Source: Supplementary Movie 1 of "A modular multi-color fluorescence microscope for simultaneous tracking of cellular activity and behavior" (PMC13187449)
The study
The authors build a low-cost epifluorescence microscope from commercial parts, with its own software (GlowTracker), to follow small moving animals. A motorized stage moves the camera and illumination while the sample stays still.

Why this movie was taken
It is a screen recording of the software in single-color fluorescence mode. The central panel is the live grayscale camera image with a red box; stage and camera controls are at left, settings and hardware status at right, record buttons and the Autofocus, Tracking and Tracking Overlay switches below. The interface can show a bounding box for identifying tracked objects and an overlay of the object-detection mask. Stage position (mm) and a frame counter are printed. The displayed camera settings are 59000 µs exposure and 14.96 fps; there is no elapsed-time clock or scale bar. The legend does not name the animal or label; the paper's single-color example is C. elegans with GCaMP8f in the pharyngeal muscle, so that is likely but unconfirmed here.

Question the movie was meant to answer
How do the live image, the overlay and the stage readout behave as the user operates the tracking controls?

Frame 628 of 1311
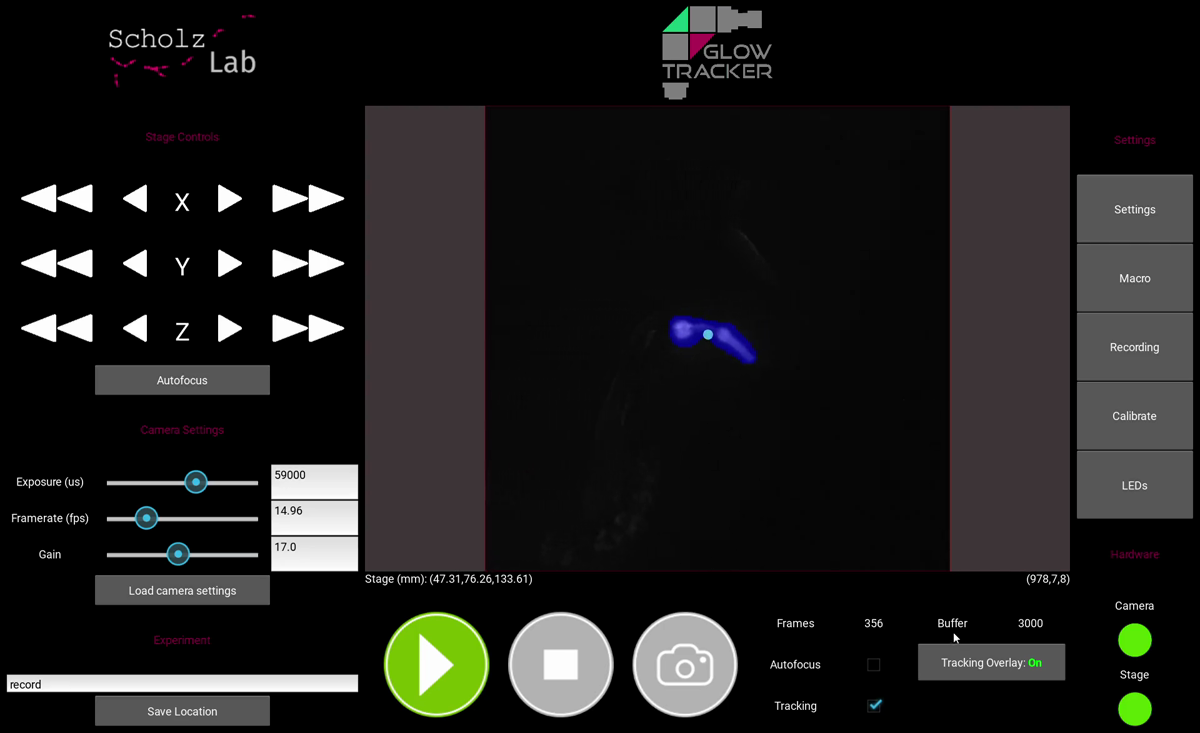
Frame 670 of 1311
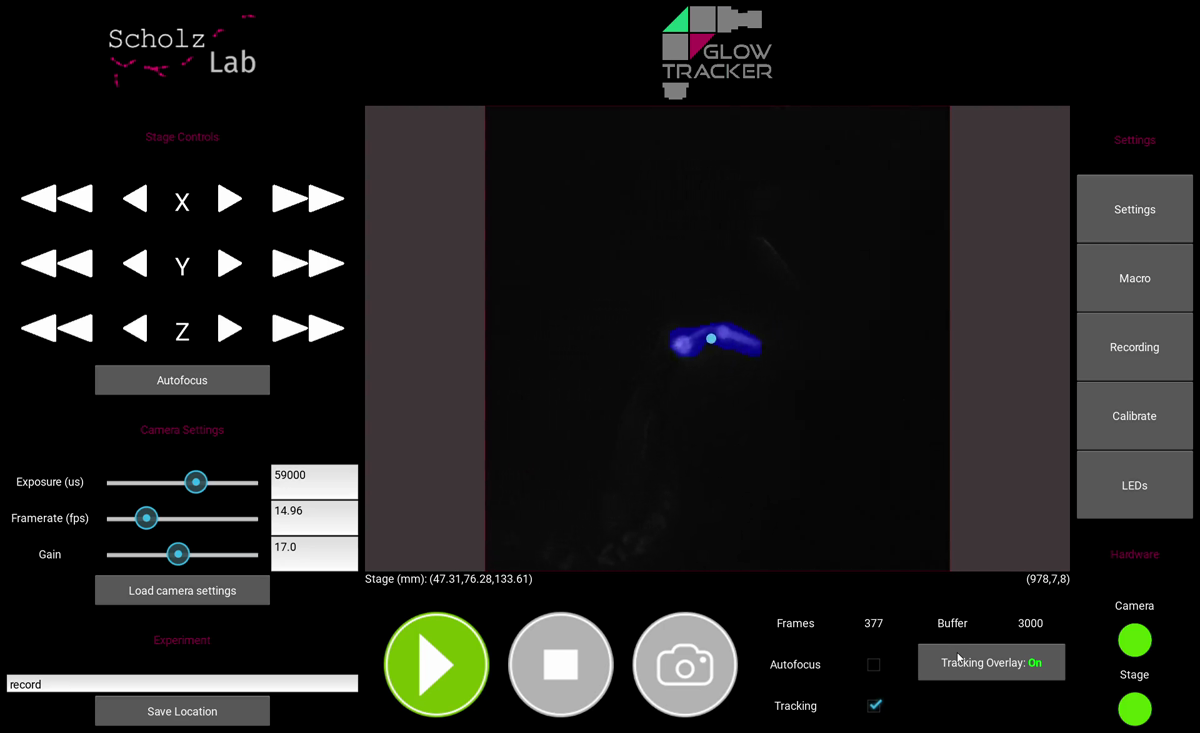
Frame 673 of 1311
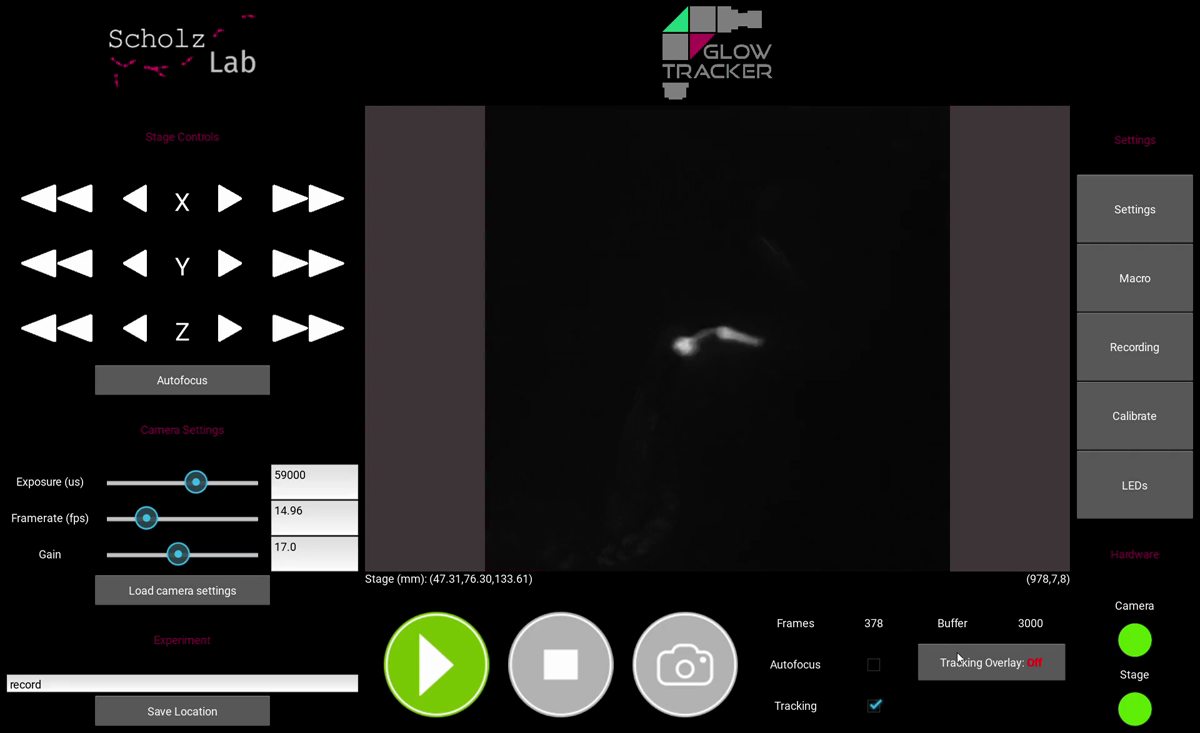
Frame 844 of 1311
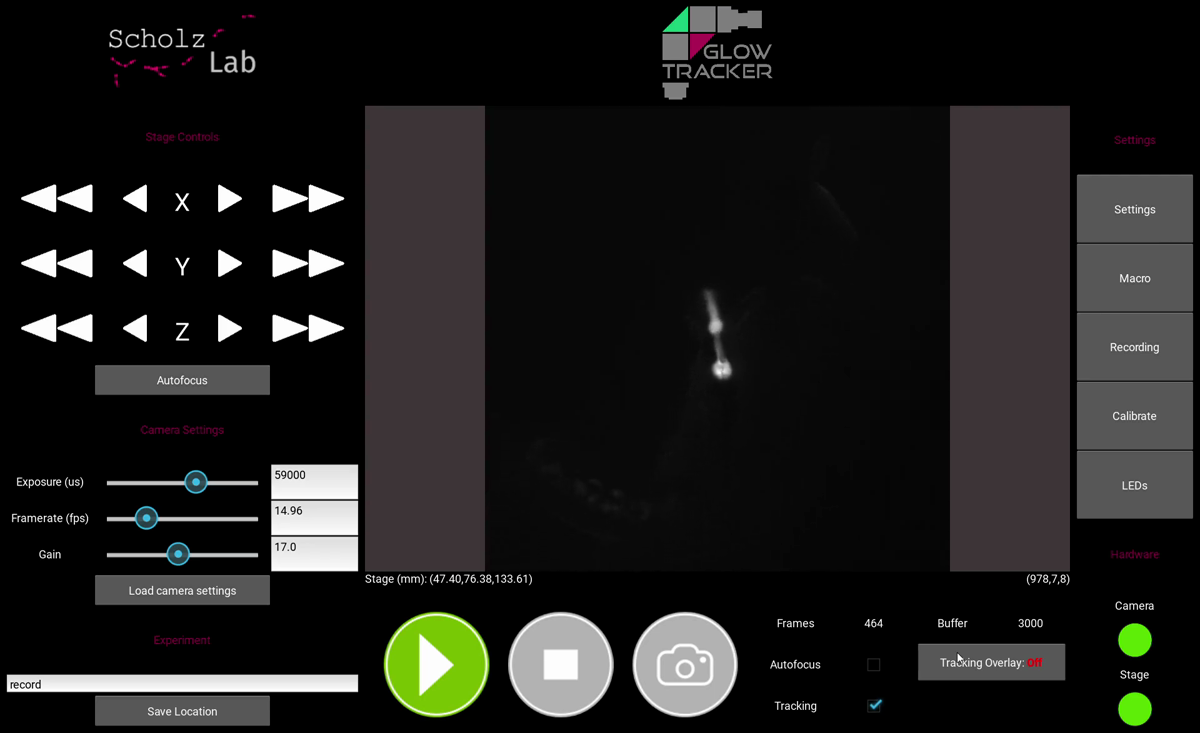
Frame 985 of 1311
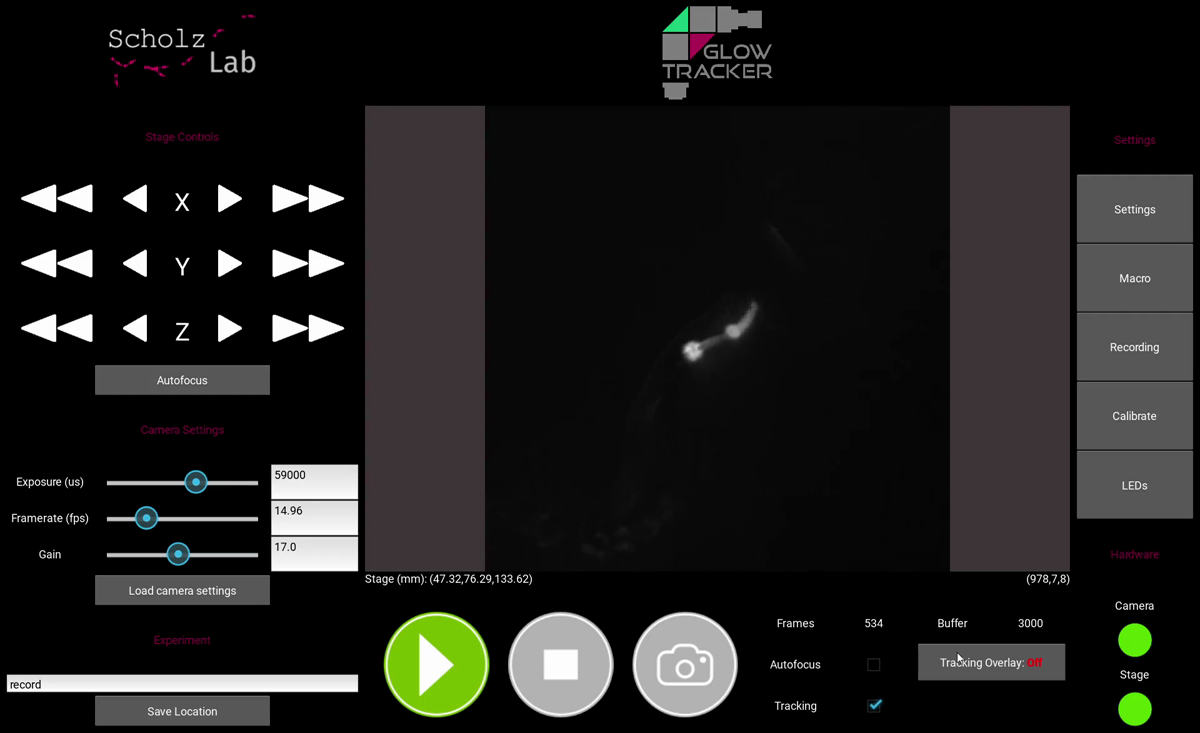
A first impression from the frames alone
Nose swings continue at large amplitude through the reversal. Frames: during the slow later bouts of backing the corpus swings to one side, across, back, and finally about 75 degrees across, while the trunk retreats or stalls. Established: in touch-evoked escape reversals, tyramine from RIM normally suppresses side-to-side head movements. Inference: this may be a spontaneous or weak reversal without strong tyramine release, or one in which suppression has worn off as backing slows. The first, faster bout (frames 548-628) shows slower head motion, so suppression may have been present early and then lost. Some isthmus rotation is only the neck following the curved track, so the corpus-to-isthmus angle is the relevant measure.

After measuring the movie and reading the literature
Worm's biggest nose swings fall near backing stalls
In one stop-and-start reversal by one worm, three of four large nose swings happened mostly after the trunk had stopped moving, while the fourth happened mostly during renewed backing, so the head is neither fully still nor swinging freely throughout.

What cannot be shown comes first. Why the head moves, and whether tyramine is involved, is untested: it would need many reversals in several wild-type, tdc-1 and lgc-55 animals, and there is one worm and one reversal. The only statistical test available, head speed against body speed, was not significant.

The first reader saw a worm swing its nose widely while backing and suggested weak or fading tyramine suppression. I measured the corpus-isthmus angle frame by frame and placed the animal in a world frame using a plate mark that follows the stage readout. The swings are real: -45 degrees at frame 715, +10 at 745, -43 at 805, +28 at 838 and -44 at 868. Noise is about 3 degrees. In the two largest, of 70 and 72 degrees, the isthmus hardly turns, so these are true nose bends.

The reversal is broken by stalls near frames 637-652, 730-757 and 832-871. Gut markings, tracked independently of the head, show that 3 of 4 large swings have most of their travel after the trunk stops, and 1 of 4 lies entirely in a stall. The fourth, 745-805, runs mostly during renewed backing, though the isthmus was turning too. An earlier 48-degree change at 610-640 is also in backing, making 3 of 5 overall. The swing that begins at 805 starts about half a second before the trunk stops. Bulb speed gives a less favourable split, with 68% of the 808-838 swing at more than 20 um/s backward. Over the whole reversal total head travel was larger in backing, 187 against 134 degrees, in about twice as many frames. So the reader's wording is partly right: swings overlap backing, but the largest fall at or near stalls. The suggested early suppression is weak, 29 against 36 degrees per second.

The likeliest reading is ordinary. Kaplan et al. (PMC7014571) found head-casts only in forward crawling, more when it slows, and SMD activity at reverse-to-forward transitions; the last two swings straddle such a transition. Suppression through tyramine is documented for touch-evoked backing, and no touch is seen here. What is left is the overlap with backing, which could be the body wave leaving through the head.

The source paper plots speed, pumping and reversals in Fig. 5, not head angle; a text search of its supplement found nothing. Its other two movies show fly larvae, so there is no replicate.

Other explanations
1. Weak or absent suppression in a spontaneous reversal (the reader's idea). For: 745-805 and 610-640 run mostly in backing; 805-823 overlaps 17 um of retreat; 187 deg of travel in backing over 548-877. Against: the two largest swings lie partly or wholly in stalls; theta does not cross sides in fast backing within 673-877. Tyramine is untested. About 0.2.
2. Suppression present early then lost. For: 29 against 36 deg/s. Against: small difference, and a 48 deg change sits in the fast bout. About 0.05.
3. Backward body wave or neck following the track. For: the isthmus turns 28 deg in 610-640 and 24 deg in 769-805, the two mostly-backing changes. Against: isthmus fixed (4, 0 deg) in the two largest swings. About 0.1 as the main cause overall.
4. Artefact of recentring, overlay or focus. Against: theta does not depend on position; overlay off in 673-985; the z change at 871-874 follows the swings. About 0.02.

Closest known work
Nearest: PMC7014571 (opened, passages). About 1 Hz head-casts occur exclusively in forward crawling, none in reversals; more when crawling is slow; SMD peaks mark reverse-to-forward transitions, typically with reorientation turns. Same: 3 of 4 swings lie mostly in stalls and the last pair straddles the transition. Different: the stalls interrupt a reversal, and parts of the swings overlap retreat. What is left as new: only that overlap, in one animal.
PMC3614513 (opened, passages): gentle touch gives backing with head movement suppressed via tyramine and LGC-55; here no touch is seen.
PMC8932558 (opened, passages): suppression scored after touch; FLP-18 facilitates re-initiation of head movements after the omega turn.
PMC8570696 (opened, passages): RIM tyramine and short or long spontaneous reversals; head oscillation not measured in the passages read.
PMC6062986 (opened, passages): RME inhibited in spontaneous and evoked backing alike; sharp head bend at re-initiation of forward movement.
PMC4562599 (not opened; abstract only): LGC-55 relaxes the head in escape.

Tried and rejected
First landmark tracking took the overlay dot for the metacorpus; the second still failed in many overlay frames. Inpainting the dot left three bad frames, which were interpolated. Stage text alone was too coarse and follows the pharynx centroid, so the plate mark was used. Bulb speed is smeared by smoothing and by the head, and gives a less favourable split than the gut (a check against); both are reported. A first gut match for the second stall returned nothing and was redone. The speed correlation was not significant. My first draft left out the 745-805 return swing, which runs mostly in backing; it is now counted.

